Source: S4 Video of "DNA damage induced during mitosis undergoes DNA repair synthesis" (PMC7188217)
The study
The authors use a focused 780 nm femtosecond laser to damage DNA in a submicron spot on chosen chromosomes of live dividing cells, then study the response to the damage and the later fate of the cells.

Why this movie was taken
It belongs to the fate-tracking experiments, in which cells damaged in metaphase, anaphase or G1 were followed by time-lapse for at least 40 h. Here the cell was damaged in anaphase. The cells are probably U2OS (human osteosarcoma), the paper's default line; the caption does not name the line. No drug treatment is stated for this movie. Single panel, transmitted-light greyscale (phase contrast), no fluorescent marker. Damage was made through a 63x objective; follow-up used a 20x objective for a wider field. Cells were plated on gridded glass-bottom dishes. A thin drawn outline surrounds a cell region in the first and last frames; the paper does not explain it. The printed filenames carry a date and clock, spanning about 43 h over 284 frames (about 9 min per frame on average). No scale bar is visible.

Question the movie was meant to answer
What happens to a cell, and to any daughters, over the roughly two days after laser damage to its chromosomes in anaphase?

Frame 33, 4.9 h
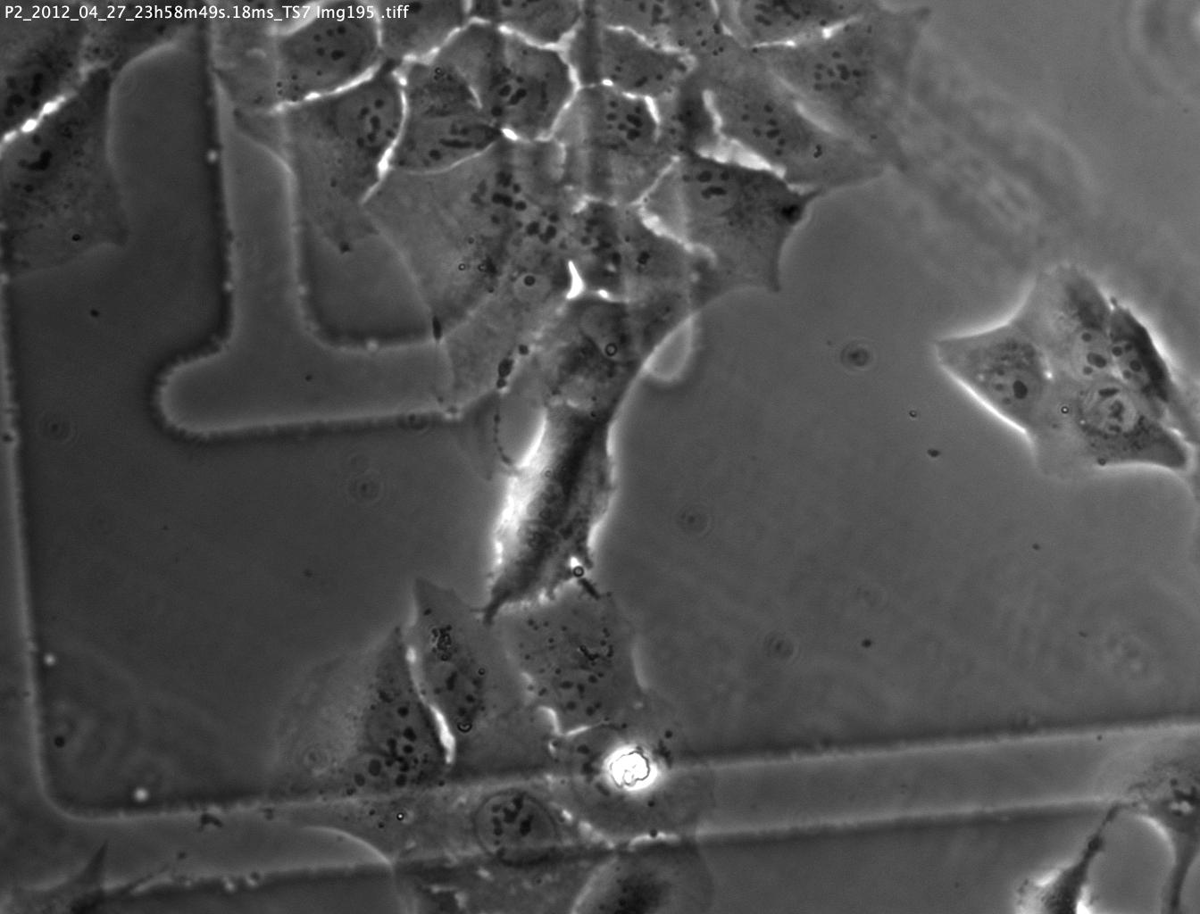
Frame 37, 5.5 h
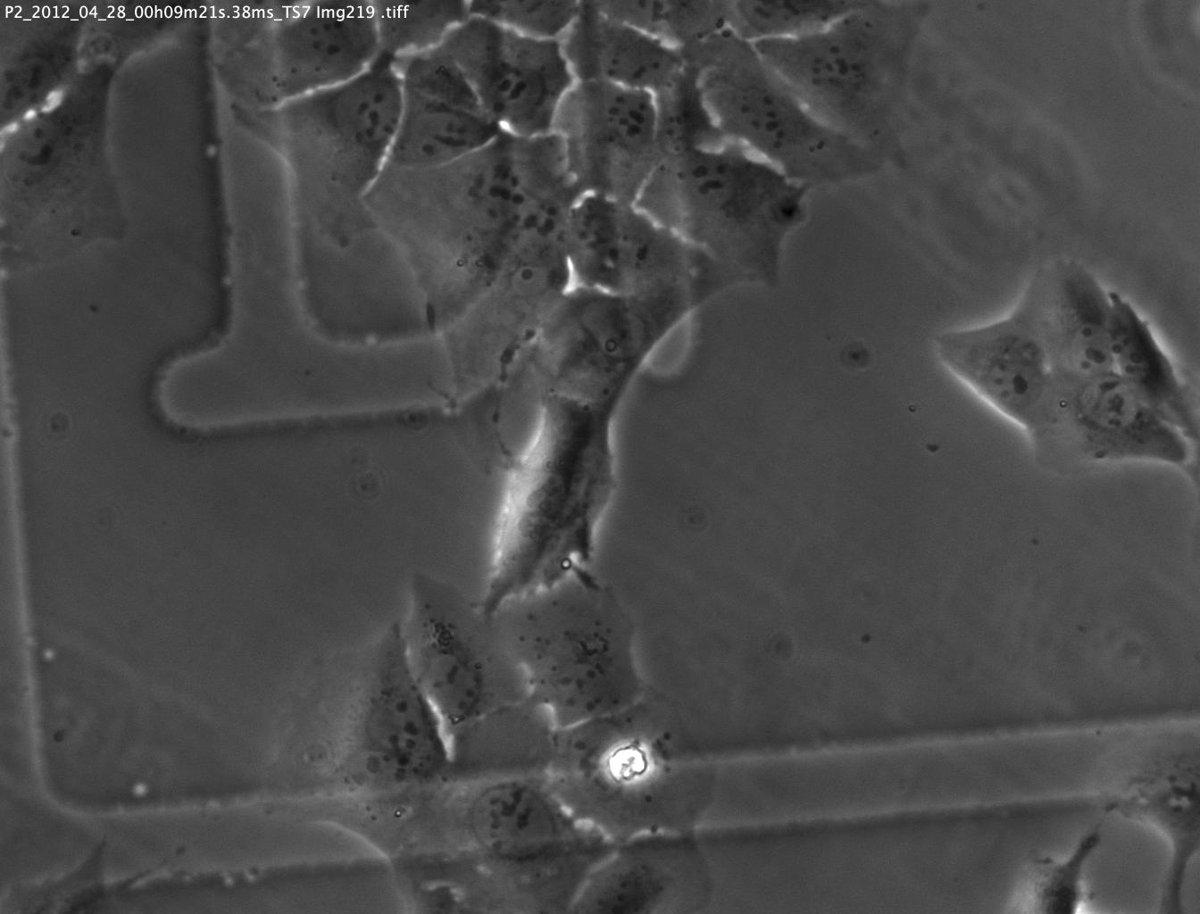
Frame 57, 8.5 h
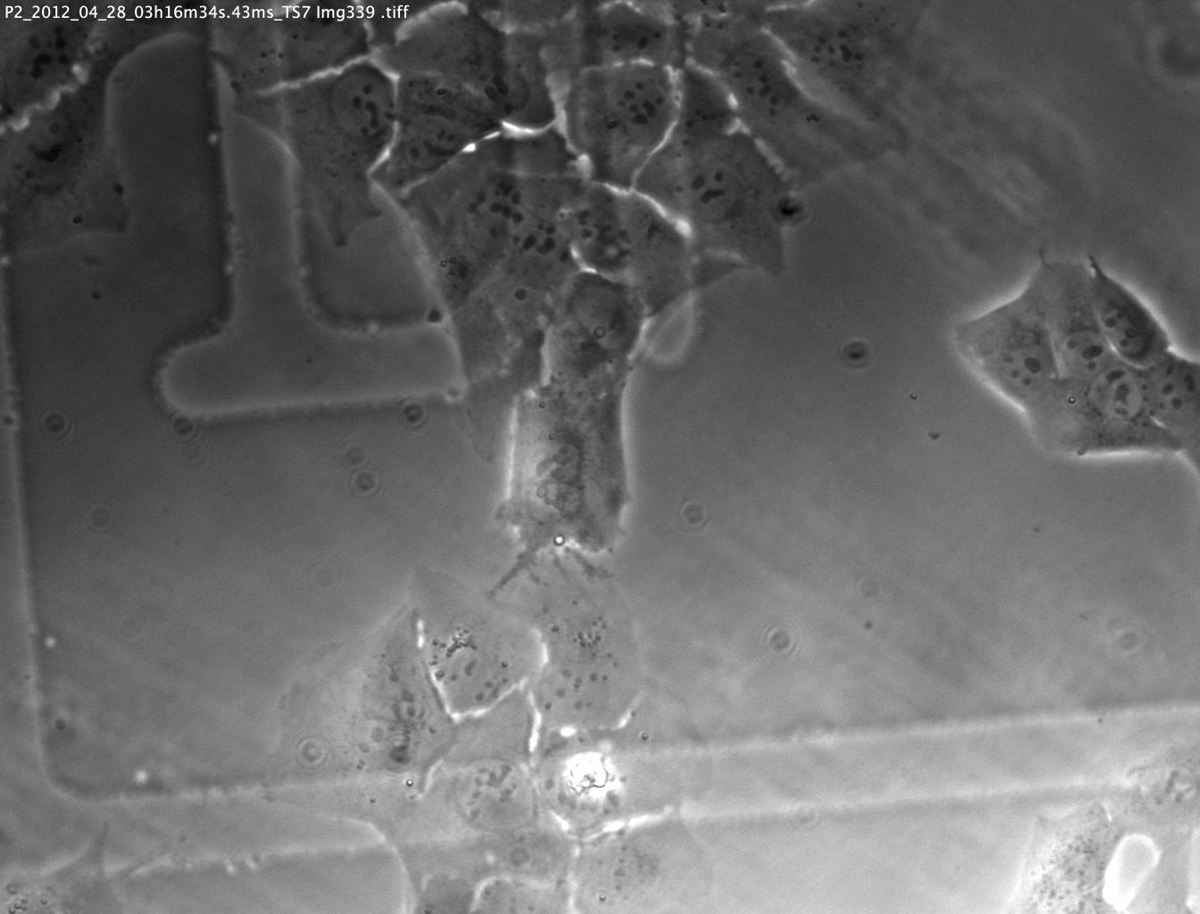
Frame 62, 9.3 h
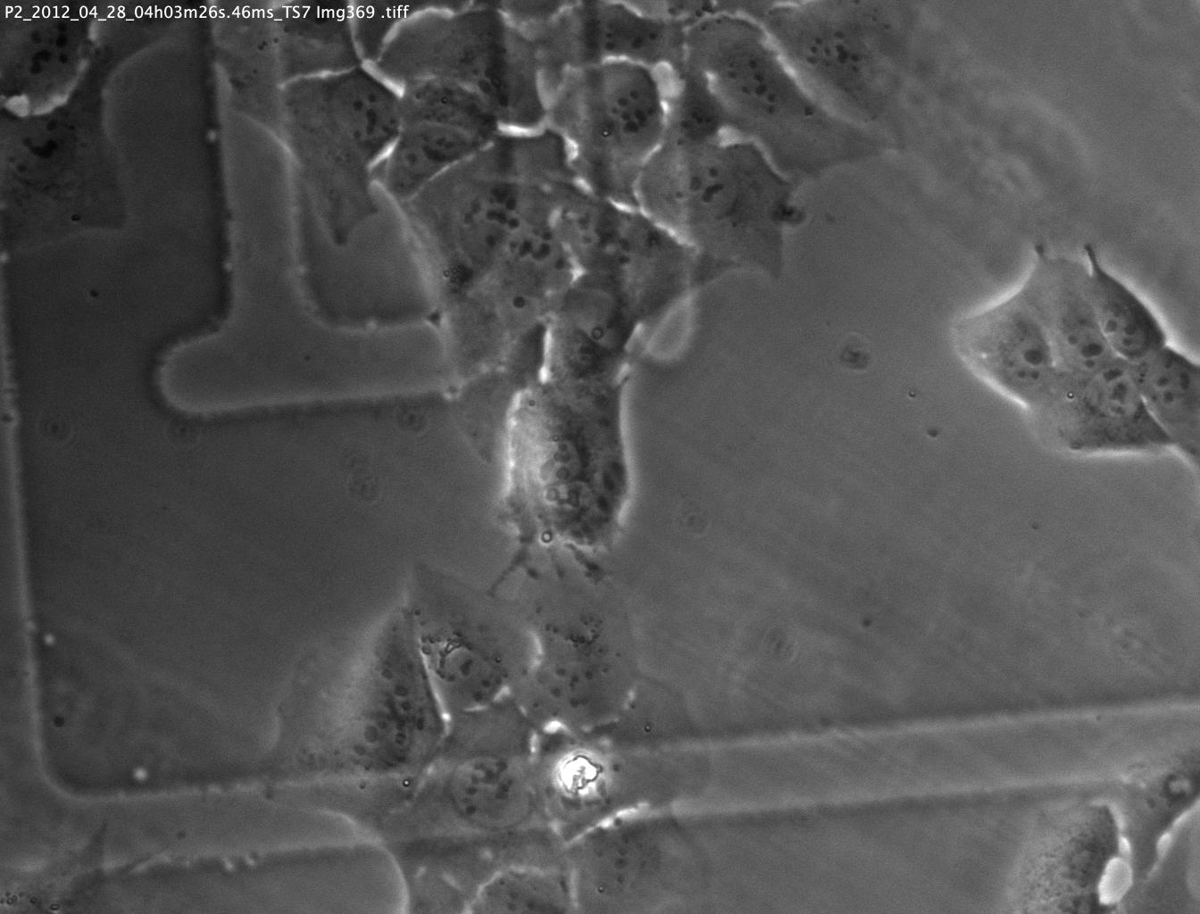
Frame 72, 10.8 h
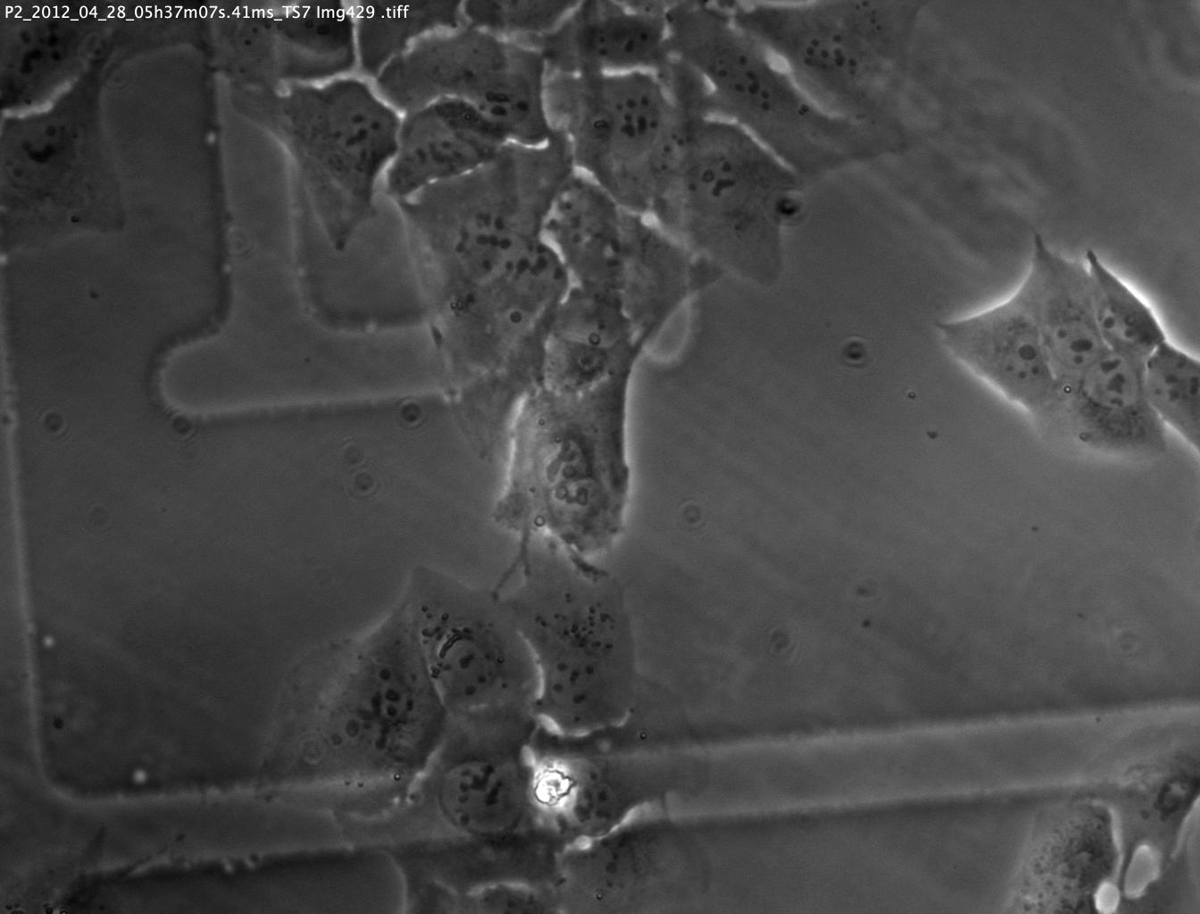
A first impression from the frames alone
Anaphase-damaged cell loses a formed furrow and stays one binucleate interphase cell to the end. Frames: two rounded lobes with a sharp border are present by about 0.3 h, the border is gone by about 2.3 h, and one body with two abutting nucleolus-bearing nuclei persists to 43.1 h without rounding. The drawn outlines at about 31 h and at the end enclose both nuclei. Established: a furrow that ingresses and then regresses points to late cytokinesis rather than furrow placement. Inference: chromosome damage acted on cleavage or abscission. One cell without a sham control cannot prove this.

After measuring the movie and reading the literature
Laser-hit dividing cell rejoins into one two-nucleus cell
One human cell hit by a laser while separating its chromosomes began to split in two, lost the dividing cleft about two to three hours into the movie and stayed a single cell with two nuclei to the end at 43 hours; the source paper already reports the failed split, although its figure labels the moment 13 to 15 hours.

What could not be tested comes first. There is no membrane or midbody marker and no sham-irradiated cell, so the cause of the event and its exact stage stay open. Everything below about the target is one cell in one movie.

The laser-hit cell starts to divide and then goes back. It is S-shaped in frames 1-2 and has two lobes with a sharp border in frames 3-8. The barrier between the lobes stays at 1.01-1.07 of background to frame 13 and falls to 0.69 by frame 17; later values are unusable. The printed clock puts this at 1.9-2.5 h, and no border is visible by 2.8 h. Two abutting nuclei then lie in one spread body from about frame 50 to the last frame at 43.1 h. No rounding was seen in the frames viewed, but my brightness test for rounding failed. The authors' outlines enclose both nuclei but are not membranes.

A daughter border can be seen in this assay: in S3 it is sharp at frames 12-18 and blurred later. S2, hit in metaphase, also loses its furrow. So one of three other movies repeats it, and the one other anaphase movie does not. Furrow regression is the best reading; a hidden border or later fusion is unlikely.

That the damage caused it is plausible only. In PtK2 cells single chromosome-tip hits gave regression in 12 of 99 cells, but arm hits gave 0 of 76 and cytoplasm hits 0 of 71. The hit site here is unknown. One large neighbour may also have failed to divide, in poor focus. Lack of a second mitosis is not arrest, since controls take up to 43 h.

The source paper reports this event in the movie caption, in Fig 9B and in Fig 10D. One correction is left. Fig 10D's panels labelled 13:20, 13:40, 15:00 and 21:00 match, by eye, frames 7, 9, about 17 and about 42-48, which are 0.9, 1.2, 2.5 and 5.9-6.8 h by the movie clock. All four late labels disagree with the clock. An added 12 hours explains three; the fourth goes against it. The true timing is like the regression already known after tip damage (mean 88 min). This is a labelling correction and not new biology, so the finding scores low.

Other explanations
1. Two daughters pressed together with an invisible border (about 4%). For: no membrane marker; a fine line lies between the nuclei. Against: the line does not reach the cell edges and the body moves as one.
2. Complete division, then fusion (about 3%; cannot be separated from regression if a bridge stayed open). For: the legend says one anaphase cell 'appears to have fused at a later point'. Against: the border goes at about 2-3 h by the movie's clock, in a few frames.
3. As the cause: spontaneous cytokinesis failure (about 30-35%). For: no sham control; a large neighbour with no sign of having been targeted rounds at frames 126-136, blebs into several lobes at 138-142 and spreads with no clear internal borders by frame 147. It is 1 abnormal cell in poor focus, and its irradiation history is unknown. Against: at least 2 neighbour divisions yield two bodies.
4. Durable arrest: not shown. Undamaged controls take 29-43 h to the next mitosis (mean 37, SD 5, N = 11).

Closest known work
Nearest: PMC7188217 (source, opened): same cell, same reading. What is left is a correction of the times in Fig 10D and the explicit two-nucleus state to 43 h.
PMC2928297 (opened): laser damage to chromosome tips in anaphase, PtK2 cells; same outcome, regression at a mean of 88 min (SD 25) for single tips and 101 min (SD 32) for multiple tips. Differs: marsupial cells, known hit sites, controls; no two-day follow-up in the passages read. Regression here is of the same order, somewhat later.
PMC5520019 (opened): PARP-inhibitor lesions, chromatin bridges, cytokinesis failure and multinucleation; different damage.
PMC5192180 (abstract only): abscission-checkpoint failure gives binucleate cells.

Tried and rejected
Brightness test for rounding: failed, gives values above a real mitosis without one. Barrier measure after frame 18: unusable, reads the cell below. A single 12 h offset for all Fig 10D labels: tested on frames 42-60 and rejected for the 21:00 panel. The neighbour's failed division as a control: too blurred. Arrest: rejected, control times reach 43 h. Numerical matching of figure panels to frames could not be run because the figure file is not in the sandbox; matches are by eye. Checking Fig 10C against S3: daughters not identifiable.

